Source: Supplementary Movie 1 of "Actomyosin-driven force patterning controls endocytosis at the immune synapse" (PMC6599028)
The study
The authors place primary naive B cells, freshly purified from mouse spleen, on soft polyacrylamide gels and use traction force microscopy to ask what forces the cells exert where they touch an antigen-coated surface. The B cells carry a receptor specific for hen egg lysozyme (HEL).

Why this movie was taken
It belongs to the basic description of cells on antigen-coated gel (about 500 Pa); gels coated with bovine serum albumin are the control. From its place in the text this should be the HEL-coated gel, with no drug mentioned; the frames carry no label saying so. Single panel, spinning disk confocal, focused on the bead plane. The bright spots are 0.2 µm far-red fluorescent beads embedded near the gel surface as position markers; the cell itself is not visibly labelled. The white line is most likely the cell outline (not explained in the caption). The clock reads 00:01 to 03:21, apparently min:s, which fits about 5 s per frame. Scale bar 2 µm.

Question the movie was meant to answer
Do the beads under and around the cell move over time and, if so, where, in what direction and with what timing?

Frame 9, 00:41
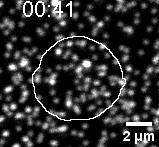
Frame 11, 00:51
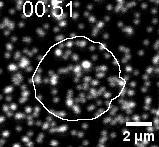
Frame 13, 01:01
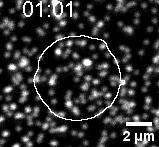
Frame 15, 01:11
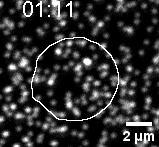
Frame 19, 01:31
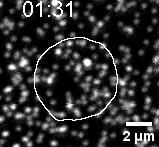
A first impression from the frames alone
Beads right of centre turn hazy and merge during each pull, suggesting out-of-plane gel motion. Seen: distinct, fairly sharp spots at 00:01-00:31 become a blurred, lower-contrast cluster at 00:41-00:51 and more strongly at 01:36-02:16, then resolve again by about 02:31-02:36. The brightest bead nearby and beads outside the contact keep similar sharpness, so whole-field focus drift is unlikely. Inference: in addition to lateral pulling, the cell may lift or indent the gel there, moving beads out of the focal plane. The notes treat traction as purely in-plane. Alternatives are crowding of beads below the resolution limit, motion blur during exposure, and compression. Blur that persists through the 01:51-01:56 hold argues against motion blur alone.

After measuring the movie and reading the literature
Beads look hazy mainly because they crowd together
In one B cell, in both of two squeezes of the soft gel, marker beads under its right half are pushed sideways into a tighter cluster and overlap, which explains most of the haze; a small extra widening of beads at the centre of the cluster remains, and this movie cannot say whether it comes from up-and-down motion.

Vertical bead position was not recorded, so the first reader's mechanism cannot be tested directly in this movie. What can be tested is whether sideways motion is enough. 

The observation holds. In one B cell, in 2 of 2 contractions, the bead cluster under the right half loses contrast (about 0.87 to 0.71, then to 0.67) and recovers. Supplementary Movie 3, apparently the same cell, labels both contractions, and the haze follows its traction signal (r = -0.79). 

Most of the haze is best explained by crowding. The gel surface there converges by 16-21% and the cluster brightens in both pulls. Beads kept at fixed width and brightness and moved only sideways give nearly the observed contrast, with pixel correlation 0.97-0.98. Light per bead stays close to the bleaching controls. 

Several measurements go the other way. Splitting the fit by position, the 15 inner beads widen by 3% and 7% at the two pulls, while lateral-only synthetic movies give 0.99-1.01 and an imposed 10% blur is recovered as 8-10%. That residue is small, but it is reversible and centre-weighted. It could be vertical motion up to about 0.2 um (inference), motion during exposure, or dim beads missing from the model. A smooth lateral field alone explains less than half of the second pull's contrast loss; the rest needs irregular bead moves of about 0.1 um, fitted flexibly. Measured brightness runs 4-9% below the model in some frames. Six isolated beads keep their median width, but they lie mostly at the cluster rim, one dims more than expected, and their pull-1 light is lower than outside. 

The haze is not shown to repeat. In Movie 5, the only other raw bead field opened, the centre brightened in 10 of 10 convergence peaks but lost contrast in 5 of 10. Controls on BSA and without myosin are shown only as stress maps. 

The paper does not describe the haze (Figs 1, 2, 3 and 5). It does report irregular bead motion and, from separate 3D stacks, larger vertical motion at the centre, typically 0.01-0.02 um, too small to blur a spot visibly (inference). In monocytes, contraction with indentation does move beads out of focus (PMC9189428). 

Seen: haze, convergence, brightening, small inner widening. Inferred: crowding as main cause, about 80%. Untested: vertical motion timed to the pulls. The practical lesson, for this cell, is that beads overlap most at peak contraction; any effect on traction maps was not tested.

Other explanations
Out-of-plane motion as the main cause: about 8%. For: centre-weighted widening in 2 of 2 pulls; paper's greater z motion at the centre. Against: widening is only 3-7%, which alone would lower contrast by roughly 0.05 at most (interpolated from x1.1 giving 0.84 to 0.76), and light is about conserved. 
Small out-of-plane motion beneath the crowding: about 40%. Inference: with a 0.3 um beam waist, x1.03-1.07 matches about 0.15-0.22 um of defocus. Equally possible for the residual: motion within the exposure, dim beads absent from the model, model error. 
Whole-field focus drift: against, 40 outside beads keep width 0.99-1.00 in both pulls. 
Motion blur as main cause: haze persists through the 01:46-01:56 hold; weak as an explanation, not separately tested. 
Bleaching or outline: slow bleaching and masking do not produce reversible haze.

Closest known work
PMC6599028 (source, opened): nearest. Same: contractions, non-coordinated beads, central z motion. Different: no haze or crowding described, and z motion is not timed to pulses. 
PMC9189428 (opened, passages): monocyte peripheral contraction with cell-wide indentation, beads leaving the focal plane; here no comparable defocus was measured. 
PMC5292691 (opened, passages): simulations in which too dense beads worsen the signal-to-noise of traction maps; static, no contraction-driven crowding. 
PMC9216574 and PMC8042066: abstracts only (large local displacement tracking; astigmatic TFM). 
Left as new: only the untested possibility of pulse-timed z motion.

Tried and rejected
High-frequency ratio as sharpness: dominated by noise and codec pattern. First isolated-bead tracking: tracks jumped to neighbours; replaced by a check. Unmasked comparison: outline contaminates frames 22-24; redone in a check. Smooth-field width fit gives x1.04 and x1.07, but a lateral-only synthetic gives x1.03 and x1.04, so it is biased. Blur recovery first used the fit's own paths; repeated with independent jitter, which also revealed the inner-bead widening in the real data. Movie 5: correlation of contrast with convergence, r = 0.39, looked like a repeat; the event count (5 of 10) does not support it, and after unwarping the correlations remain (brightness r = -0.80, contrast r = 0.52), so they are not explained by that simple compression model and may be partly circular, since flow is computed from the same intensities.

